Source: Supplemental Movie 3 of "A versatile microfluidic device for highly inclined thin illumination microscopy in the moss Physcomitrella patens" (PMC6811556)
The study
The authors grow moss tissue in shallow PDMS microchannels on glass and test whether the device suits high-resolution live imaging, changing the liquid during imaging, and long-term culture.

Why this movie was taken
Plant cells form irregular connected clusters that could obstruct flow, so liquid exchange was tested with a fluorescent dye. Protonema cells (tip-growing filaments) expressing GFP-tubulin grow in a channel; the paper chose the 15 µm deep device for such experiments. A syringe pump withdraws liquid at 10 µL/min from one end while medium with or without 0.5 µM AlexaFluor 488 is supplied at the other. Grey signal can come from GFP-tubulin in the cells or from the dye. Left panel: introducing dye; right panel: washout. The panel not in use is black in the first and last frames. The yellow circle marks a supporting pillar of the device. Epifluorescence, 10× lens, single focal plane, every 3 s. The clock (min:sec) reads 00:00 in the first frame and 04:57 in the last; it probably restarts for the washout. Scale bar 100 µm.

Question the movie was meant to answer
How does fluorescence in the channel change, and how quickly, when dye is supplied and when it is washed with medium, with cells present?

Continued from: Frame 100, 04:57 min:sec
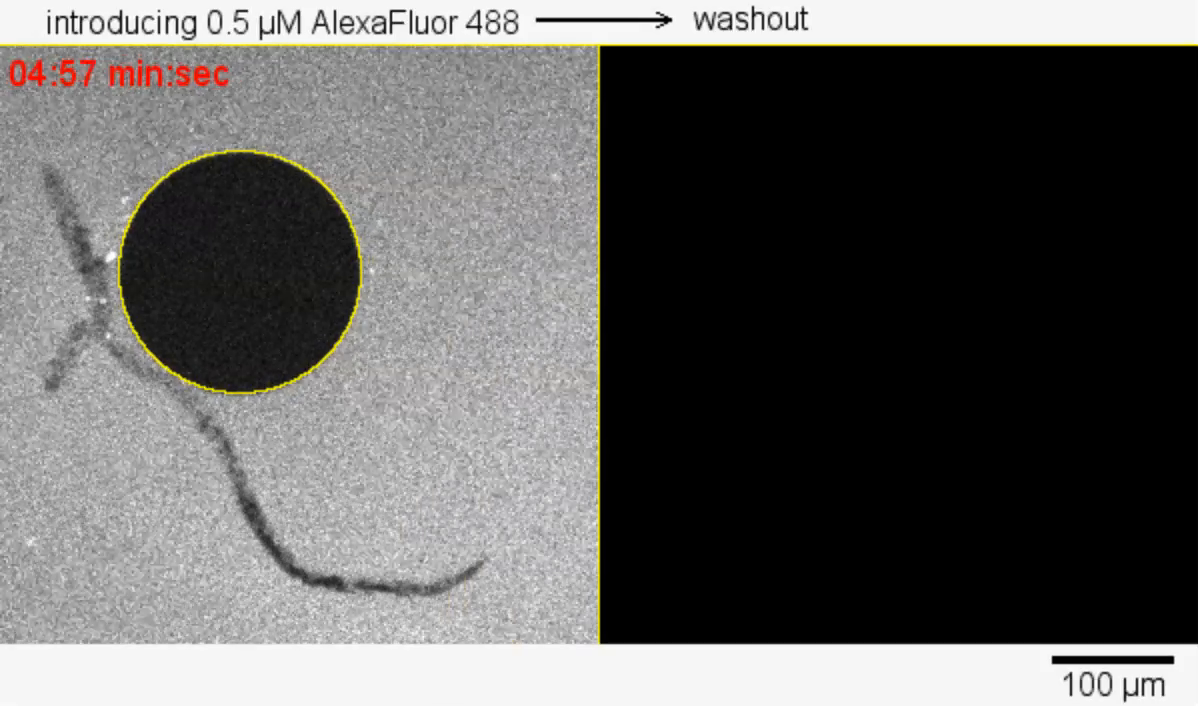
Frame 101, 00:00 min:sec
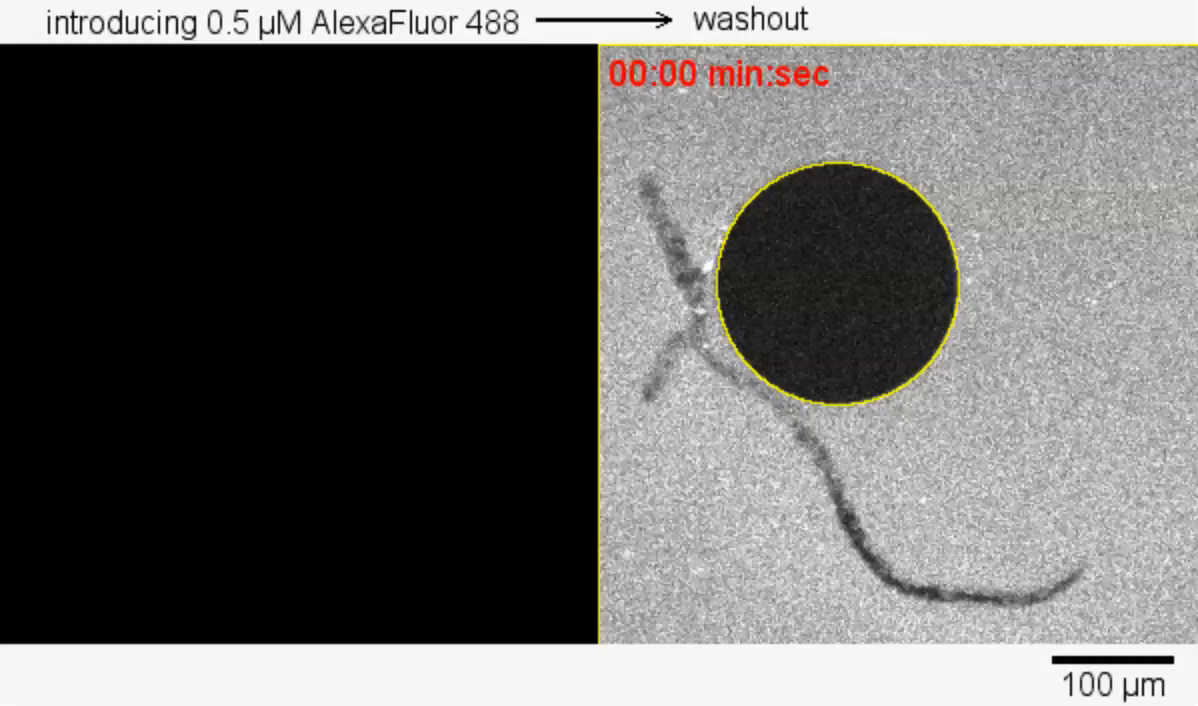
The washout recording opens with the moss still in dye, so dye-free medium has not yet reached these cells. The surrounding liquid remains near its earlier plateau, with no front or dark pocket. The clock has restarted and the time between recordings is unknown, so 00:00 need not mark when the liquid was switched. As with dye arrival, a lag is likely while dye already in the inlet and channel is cleared.

The protonemal cells remain dark after at least four minutes in dye, still consistent with membrane exclusion. The filament keeps its bend and contact with the pillar. Both have shifted together by about 10 µm, so the view was probably reframed rather than the moss displaced by flow. Relative to the pillar, only the free slender end has moved, by about 2 µm toward its concave side. This fits branches wedged firmly and a tip that can flex slightly.

Bright specks still sit between the branched end and the pillar, some slightly rearranged. The pale break in the slender filament is slightly less distinct but stays at the same place along the cell, perhaps after a small focus change or cytoplasmic rearrangement.

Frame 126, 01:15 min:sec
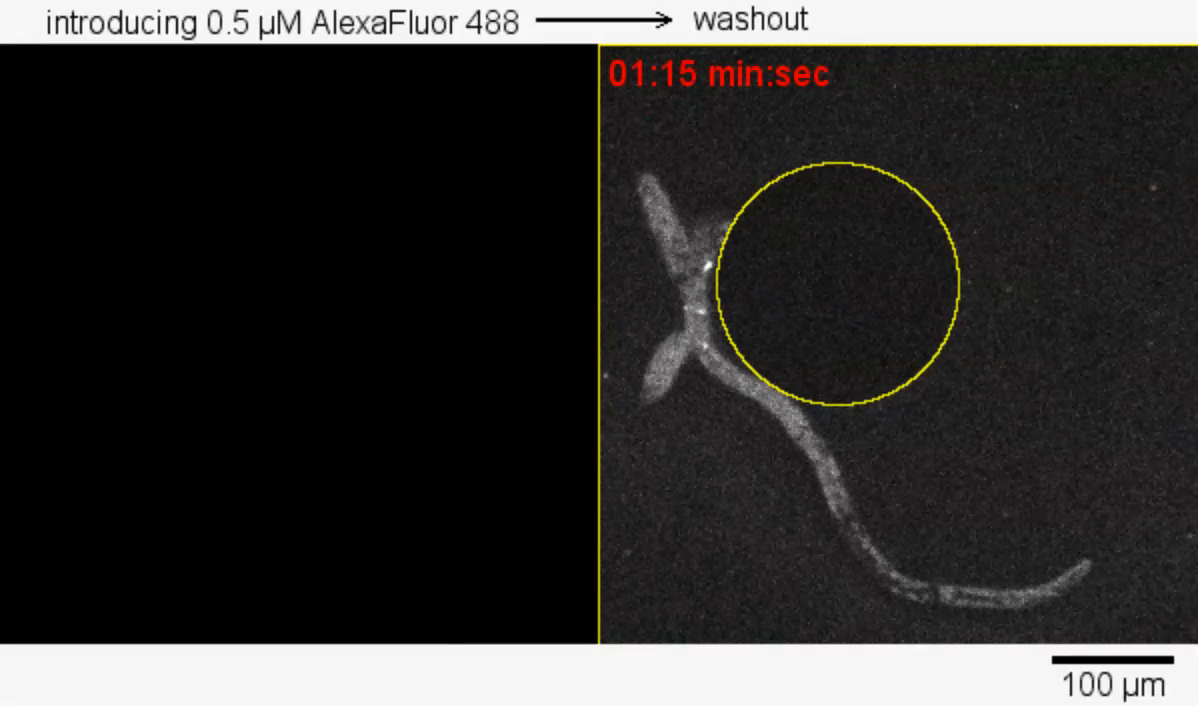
Dye-free medium has now swept most of the AlexaFluor 488 away from the moss. The surrounding liquid holds its plateau through 01:03, loses over half its dye signal by 01:06 and about nine-tenths by 01:09, and is almost as dark as the pillar by 01:15. Like dye arrival, washout is a long lag followed by rapid local exchange by bulk flow.

The sheltered pockets replay the filling in reverse. At 01:06 the liquid on the filament's concave side still holds nearly all its dye and stands out brightly against the clearing medium; it is half to two-thirds drained by 01:12-01:15 in its slowest parts and elsewhere nearly clear. The pocket between the upper arm and pillar drains last, keeping about a quarter of its dye as a haze at 01:15. A bright streak trails from the branched end where a dark one trailed during filling, so flow probably keeps the same direction. Nearby specks stay bright, fitting lodged particles or aggregates.

The cells have switched from silhouettes to bright objects, at about their pre-dye signal, so their GFP-tubulin persisted beneath the dye's glare. The slender cells' bright margins were there before dye too, so peripheral cytoplasm explains them better than wall-bound dye. Their mottling is rearranged since the start, probably by slow organelle movement or a focus change. All this favours membrane exclusion.

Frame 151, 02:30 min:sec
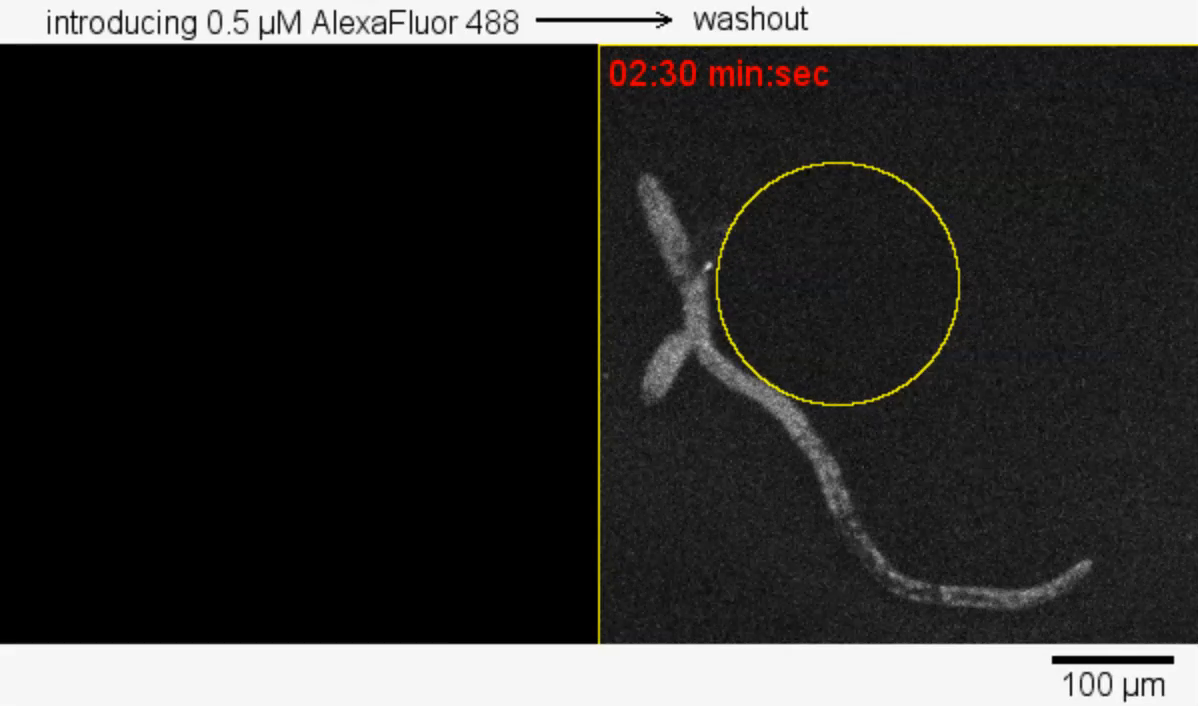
The liquid sheltered by the moss is now losing its last mobile AlexaFluor 488. The haze between the upper arm and the pillar falls from about a quarter of its dye level at 01:15 to about an eighth by 01:30, then only creeps down to a faint, patchy 6-7% by 02:30, while the open medium changes little. This tail lasts tens of seconds, longer than free diffusion across so small a pocket should take. The early drop fits narrow exits; the slow remainder probably includes dye or debris stuck to nearby surfaces. The cells therefore slow washout locally but do not prevent it.

The specks on the branched stem fade into the cells' own signal, and by 02:30 only the one nearest the pillar stands out clearly. Particles or aggregates could be losing dye, washing away or bleaching.

The protonemal cells keep their signal as this residue disappears, brightening slightly only in step with the pillar interior, as lamp or exposure drift would cause. This fits retained GFP-tubulin rather than loosely held dye. The slender filament's bright edges also persist, matching those seen before dye, as expected for peripheral cytoplasm. The filament keeps its position, with no detectable growth.

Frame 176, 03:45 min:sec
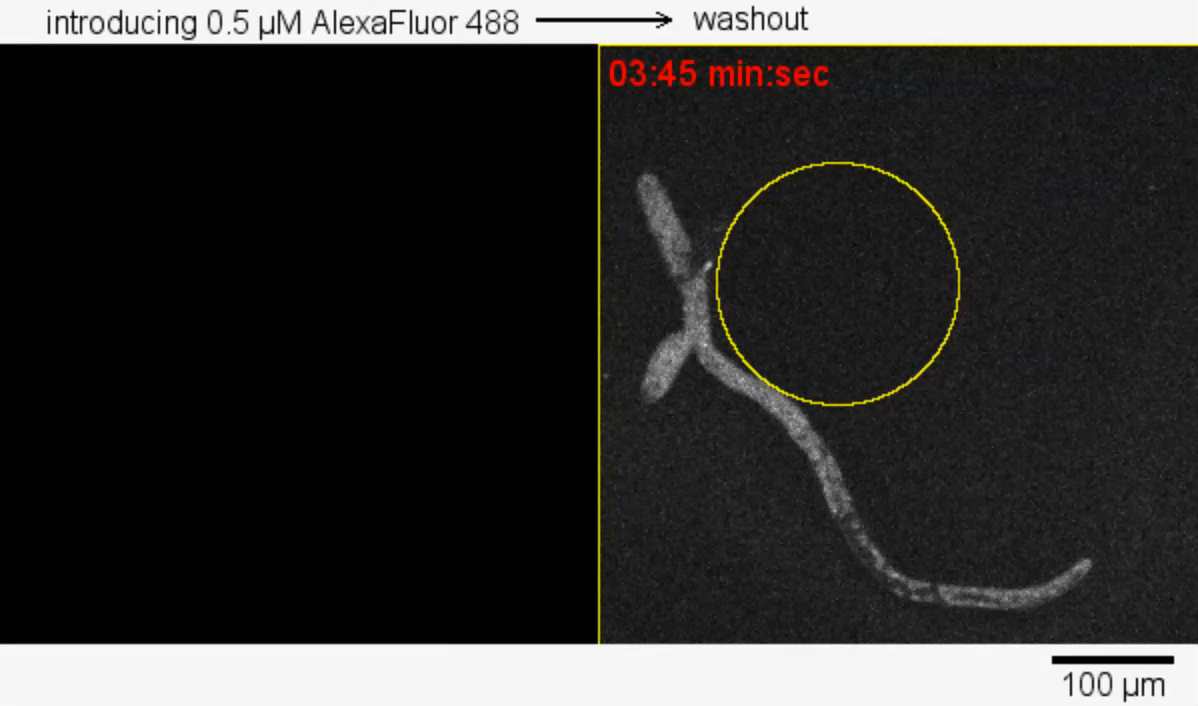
The moss now sits in dye-free medium, and washout is effectively finished. From 02:30 to 03:45 the open liquid stays about as dark as the pillar interior. In the pocket beside the upper arm a faint, patchy trace, a few per cent of the dye level, barely changes and does not spread. It probably marks dye or debris held on surfaces rather than a liquid reservoir feeding dye back to the cells.

The protonemal cells hold their signal for more than two minutes after the medium cleared. Dye loosely held in walls should have kept draining, so this further supports retained GFP-tubulin, with little bleaching. The slender filament's bright margins stop and restart at the same narrow dark gap seen before dye arrived, which would fit a cross wall separating the cytoplasm of two cells, though 10× cannot confirm it.

The last lodged speck flickers without a lasting change, so it is probably stuck firmly and losing little dye. The filament's unchanged tip and bend show no detectable growth or displacement.

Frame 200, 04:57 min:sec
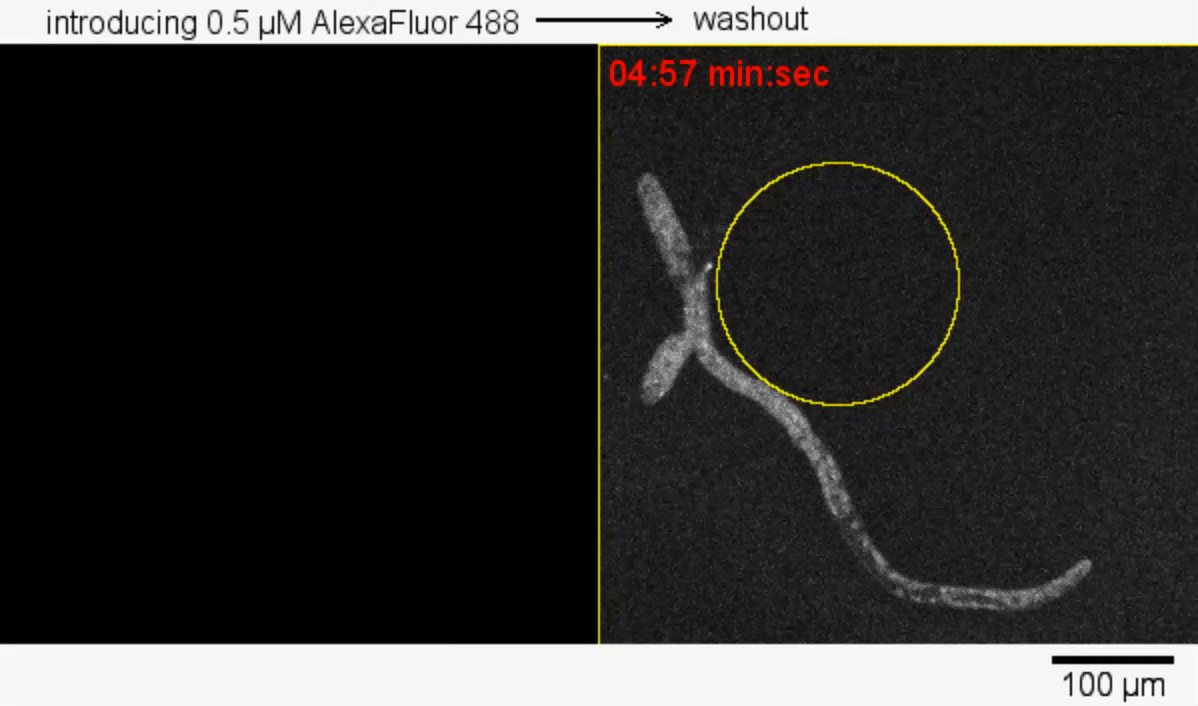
The moss remains in dye-free medium with no visible change in its surroundings, so washout has reached a stable end point. From 03:45 to 04:57 the liquid stays about as dark as the pillar interior, with only the faint trace beside the upper arm persisting. The protonemal cells keep their signal more than three and a half minutes after the open medium cleared, as expected for GFP-tubulin held inside intact cells, although a little tightly bound or internalised dye cannot be excluded. A slight late brightening is shared with the pillar interior, so it is lamp or exposure drift.

Inside the fixed outline, the cells' mottling has been changing slowly throughout this clear period. Slow focus drift could contribute, but in other work Physcomitrella organelles creep at tens of nanometres per second without cytoplasmic streaming (PMC3476433), so this may be living cytoplasm at work after the dye treatment.

Together, the recordings show that the moss reshapes exchange without blocking it. Once new liquid arrives, the open medium changes within seconds. Pockets between cells and pillar lag by seconds on the way in and by much the same on the way out; only a small residue lingers for minutes. Most of the roughly one-minute wait in each direction is therefore probably upstream delivery. The filament holds its place throughout this recording.

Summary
A branched *Physcomitrella* protonema, a chain of walled cells expressing GFP-tubulin, lies against a pillar in a shallow channel while the liquid around it is exchanged. At first only the cells are bright. AlexaFluor 488 arrives faintly at 00:54, fills most open medium by 00:57 and nears plateau by 01:12. The concave pocket catches up by then; the tighter one beside the upper arm passes nine-tenths at about 01:24. The bath then holds through 04:57. The cells become dark silhouettes because they displace dye and do not visibly fill; intact plasma membranes probably exclude it.

In the washout recording, whose clock restarts, the medium stays bright through 01:03, loses over half its dye by 01:06 and is nearly dark by 01:15. Both pockets hold their dye longer and stand out brightly as the medium clears, mirroring the filling. A haze beside the upper arm falls to a few per cent by 02:30 and a faint trace persists. The cells reappear at about their pre-dye signal and keep it to 04:57, as expected for retained GFP-tubulin. The filament stays against the pillar, and any growth would be too small to detect.

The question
The movie answers this clearly for this one field. Dye supply raises the medium from dark to bright mostly between 00:54 and 00:57, with sheltered pockets following within about 30 s of arrival (compare 00:00, 00:57 and 04:09). Washout removes about nine-tenths of the dye from open medium between 01:03 and 01:09, and pockets follow within seconds to tens of seconds (01:09, 01:15 and 04:57). The cells slow exchange beside them but do not block it. That depends on how little tissue there is: in the paper's overgrowth movie (Supplemental Movie 4), liquid enclosed by a continuous filament keeps its dye to the end while liquid outside clears. The roughly one-minute lags are probably upstream delivery, but switching times are unknown. Without a cell-free comparison or intensity calibration, the movie cannot give the cells' overall cost to flow or the residual concentration.

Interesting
1. The pocket between upper arm and pillar fills and drains at much the same pace for its first four-fifths, as passive exchange through the same gaps would predict. Only a patchy residue, about 5% of the bath level, outlasts washout. Dye held on surfaces could likewise prolong cells' exposure to a sticky drug. Confidence is moderate, because an equally small shortfall during filling would be lost in lamp drift. A non-binding dye and tracer beads would test this.

2. The slender cells have bright margins around a darker core both before dye and after washout, and a narrow dark gap keeps its place. This is probably peripheral cytoplasm around a large vacuole, with a cross wall at the gap; during the bath, the pale break beside it fits a cap of GFP-rich cytoplasm. Confidence is moderate, because chloroplast autofluorescence and focus could contribute. Confocal imaging with wall and vacuole markers would help.

3. The cells stay dark through about four minutes of dye and return to about their earlier signal, suggesting little uptake. Confidence is moderate, because out-of-focus dye could hide weak entry and the lamp drifts by about a tenth. A red-shifted impermeant dye, imaged confocally beside deliberately permeabilised cells, would separate uptake from GFP-tubulin.

